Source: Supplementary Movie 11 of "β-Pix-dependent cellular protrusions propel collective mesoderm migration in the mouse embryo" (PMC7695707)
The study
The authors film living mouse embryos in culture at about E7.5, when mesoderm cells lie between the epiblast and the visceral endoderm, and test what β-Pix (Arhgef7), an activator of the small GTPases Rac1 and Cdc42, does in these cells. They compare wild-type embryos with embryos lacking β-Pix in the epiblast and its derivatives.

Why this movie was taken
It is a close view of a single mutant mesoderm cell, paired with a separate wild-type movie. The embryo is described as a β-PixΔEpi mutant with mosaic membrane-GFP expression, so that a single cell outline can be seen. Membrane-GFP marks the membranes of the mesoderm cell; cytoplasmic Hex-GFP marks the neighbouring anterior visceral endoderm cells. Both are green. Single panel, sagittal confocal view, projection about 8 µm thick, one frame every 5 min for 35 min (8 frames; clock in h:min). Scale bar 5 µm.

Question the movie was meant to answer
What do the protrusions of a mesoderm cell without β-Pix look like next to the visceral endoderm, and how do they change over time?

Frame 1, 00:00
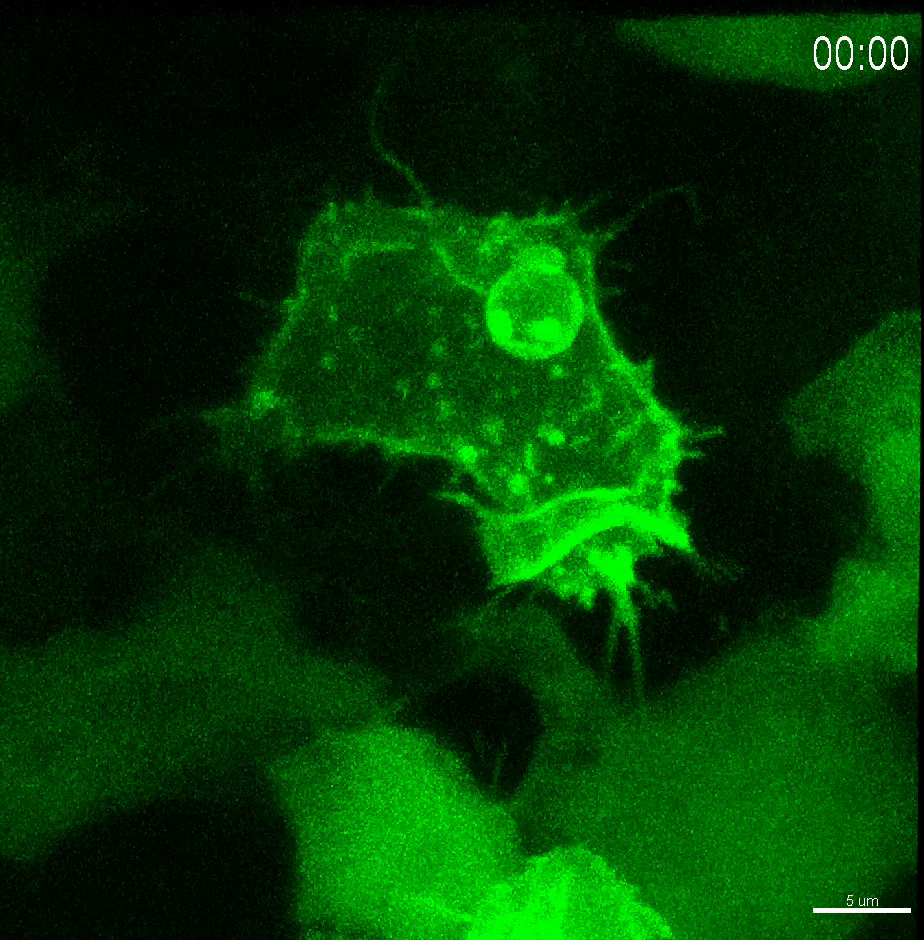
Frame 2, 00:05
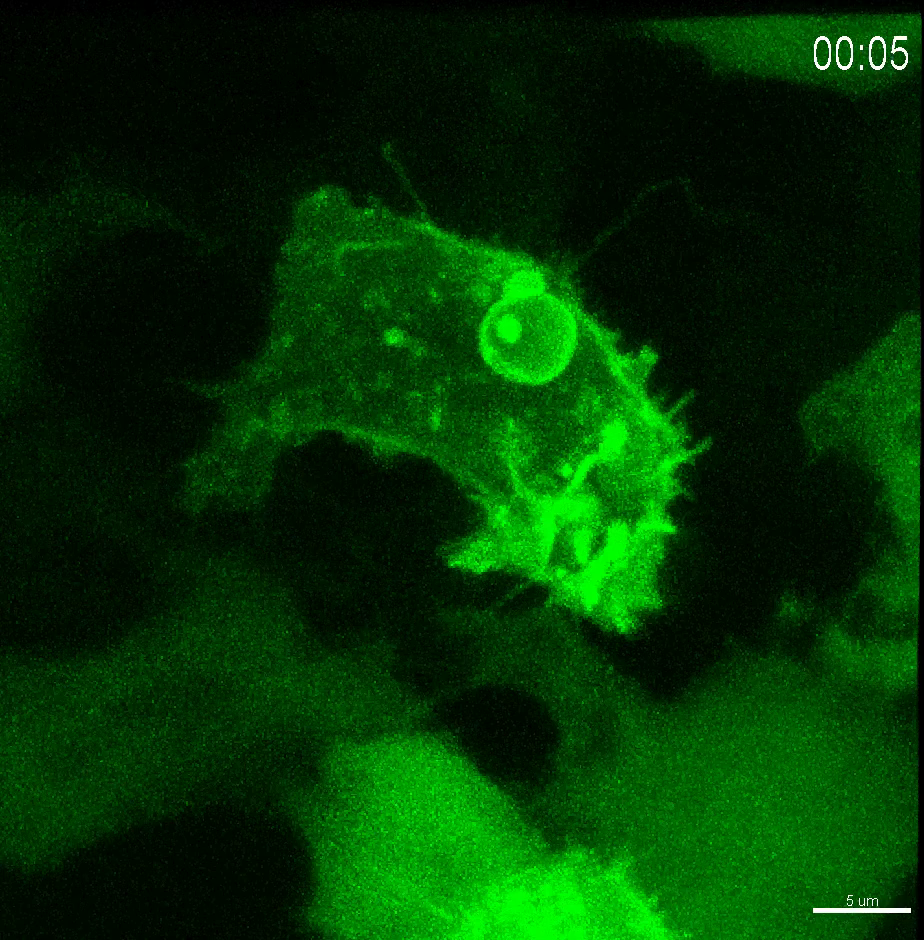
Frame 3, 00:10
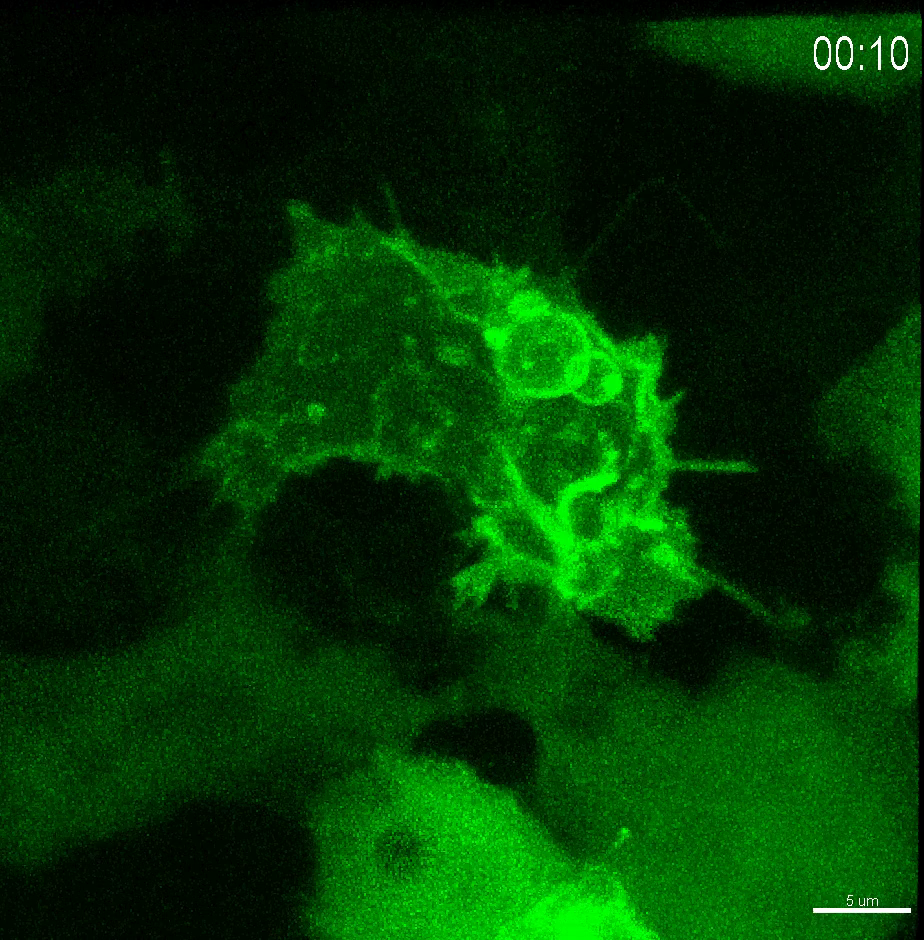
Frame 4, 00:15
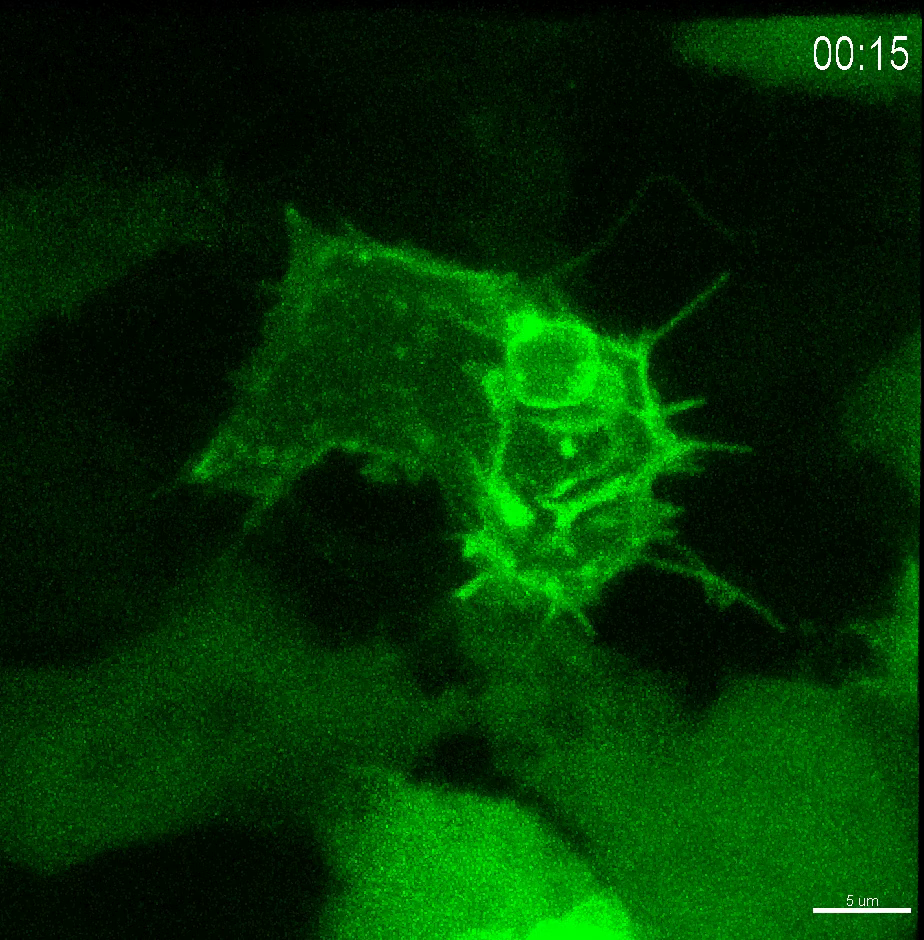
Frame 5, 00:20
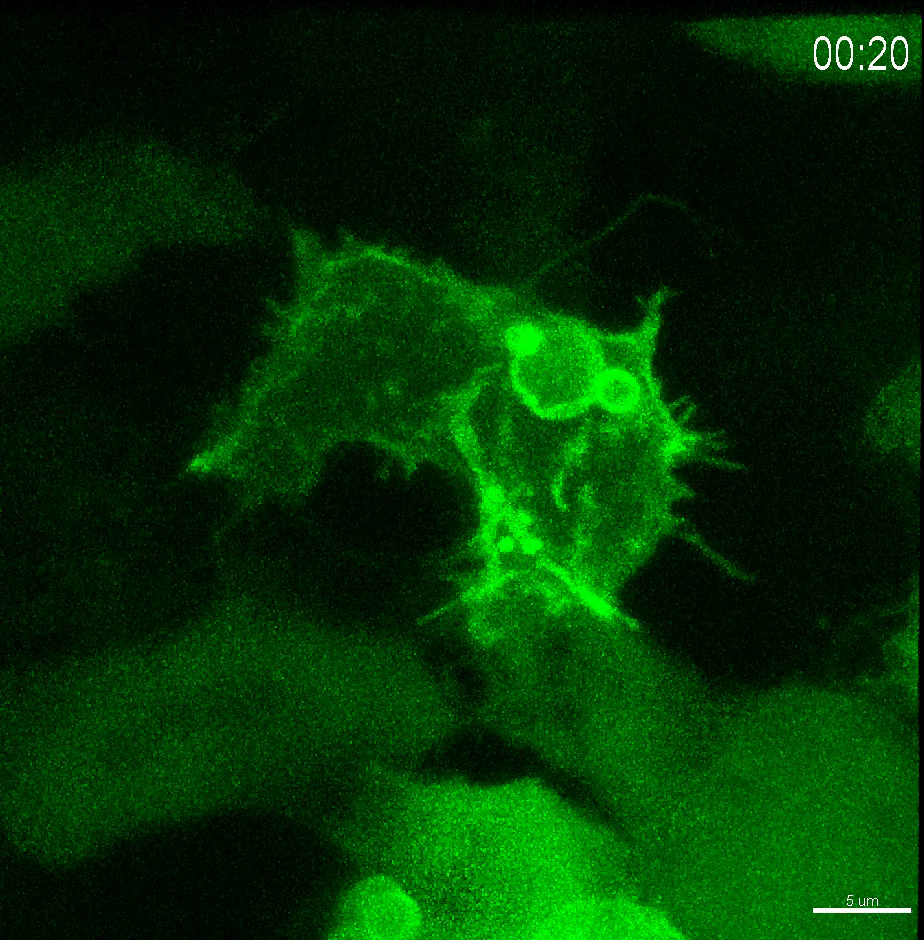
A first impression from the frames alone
The two lobes keep different surface states throughout, so polarity may survive although individual protrusions do not. Dense folds, ridges and bright membrane remain concentrated in the endoderm-facing lobe in all eight frames. The far lobe stays fainter and smoother, and its sheets are thin. This long-lived asymmetry is separate from the rapid turnover of spikes and flaps stressed in the notes. The mutant cell may keep an axis yet fail to turn ruffles at one pole into a stable front. Excess slack membrane or greater thickness at that pole could also give the pattern.

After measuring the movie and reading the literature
One lobe of a mutant cell stays folded
In the one filmed mouse mesoderm cell lacking β-Pix, one lobe stayed two to four times brighter than the other in 8 of 8 frames, but whether this is lasting polarity or just a thicker end could not be tested, one normal cell also showed a lasting bias, and the paper already shows the bright lobe.

What could not be tested comes first. The polarity reading needs cell thickness, a polarity marker and several mutant cells followed in time. None is available: there is one mutant cell, no z-stack, and 0 of 3 mutant movies opened isolates another cell's membrane.

The asymmetry itself is there. In 8 of 8 frames the near lobe is 2.0-3.8 times brighter than the far lobe, with 2.9-7.2 times stronger ridges. The bias keeps its direction, -25 to -35°. Bleaching and saturation do not produce it; endoderm brightness is steady and saturation clips the near lobe.

Much of the ridge contrast follows brightness. After dividing by local brightness the near excess is 1.3-1.4 in frames 1-2 and 1.5-2.2 in frames 3-8. The measures disagree: one simpler ratio is higher in the far lobe in frames 1-2 and equal in frame 6, whereas subtracting the noise floor raises the excess to about 1.4-3.1. A thicker, vesicle-rich end beside a thin sheet, projected through about 8 µm, is the best guess, and the paper reports mutant cells thickened in Z. It is inferred, and it does not explain the folds that remain.

The bright pole does not behave as a front: its sector lost about 27 µm² net and the far lobe gained more edge, though the mask is rough. Hex-GFP cells lie on several sides, so 'endoderm-facing' is loose. The one comparable wild-type cell is also biased over its first eight frames (brightness resultant 0.90-0.94 against 0.998 in the mutant), with a larger normalised texture bias (0.24-0.27 against 0.14-0.17). With one cell per genotype, no genotype difference can be claimed.

The source paper already shows this cell. Supplementary Fig. 3b marks accumulated membrane-GFP vesicles in the near lobe, and Fig. 4i shows bright endoderm-facing tips of mutant protrusions over 10 min. A second mutant cell, in Supplementary Fig. 3e, is bright at both ends. By eye, the same frames carry different clocks: 0, 10, 12, 14 min in the figure and 0, 25, 30, 35 min in the movie, so 'long-lived' may mean 14 min.

Saykali et al. report denser thin protrusions in wild-type mesoderm cells touching visceral endoderm. What is left as new is a count from one cell.

Verdict: observation confirmed, polarity undecided, low interest. The deciding test is the original z-stack from several cells, with membrane per surface area by pole and a polarity marker.

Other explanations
(a) Preserved polarity with failed ruffle stabilisation (about 20%). For: constant axis (resultant 0.99); residual fold excess in frames 3-8; wild-type mesoderm cells touching visceral endoderm have denser thin protrusions (PMC6450669). Against: near sector does not advance; normalised texture bias is weak in some frames; endoderm on several sides; both lobes protrude.
(b) Slack membrane at a retracting or rounding pole (about 10%). For: near sector loses about 27 µm² net. Against: mask-dependent; spikes and ridges change shape every frame as active ruffles do.
(c) Tilt or depth as sole cause (about 5%). For: far lobe dims from 52 to 44. Against: its puncta and edge spikes stay visible. Not testable without z.
(d) Undetermined mixture, including uneven vesicle or membrane-GFP load (about 15%); the paper's own reading is vesicle accumulation.
(e) Bleaching or saturation: rejected. Endoderm stays 82-88 and saturation works against the effect.

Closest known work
Nearest, opened: PMC7695707 (source): same cell, same bright lobe, read as vesicle accumulation. Next, opened at passages: PMC6450669 (Saykali 2019): wild-type mesoderm cells contacting visceral endoderm have a much higher density of thin protrusions; differs in comparing cells, in wild type, not the lobes of one mutant cell. Left as new: only that in 1 mutant cell the bright lobe kept its position over 8 frames, with a number for it. Seen in search only, not opened: PMC10297213, PMC3817791, PMC2914637.

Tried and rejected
First threshold mask merged with endoderm and lost the dim lobe; replaced. First ridge script failed on a library argument, rerun as a check. Texture correlation for turnover discarded: null as high as test, shifts at search limits, so ruffle turnover is by eye only. A mutant-specific axis rejected: wild type is also biased, and its normalised texture bias is larger over its first eight frames (0.24-0.27 against 0.14-0.17). Bleaching and saturation rejected. Tests that could not be run: thickness, polarity marker, more mutant cells.

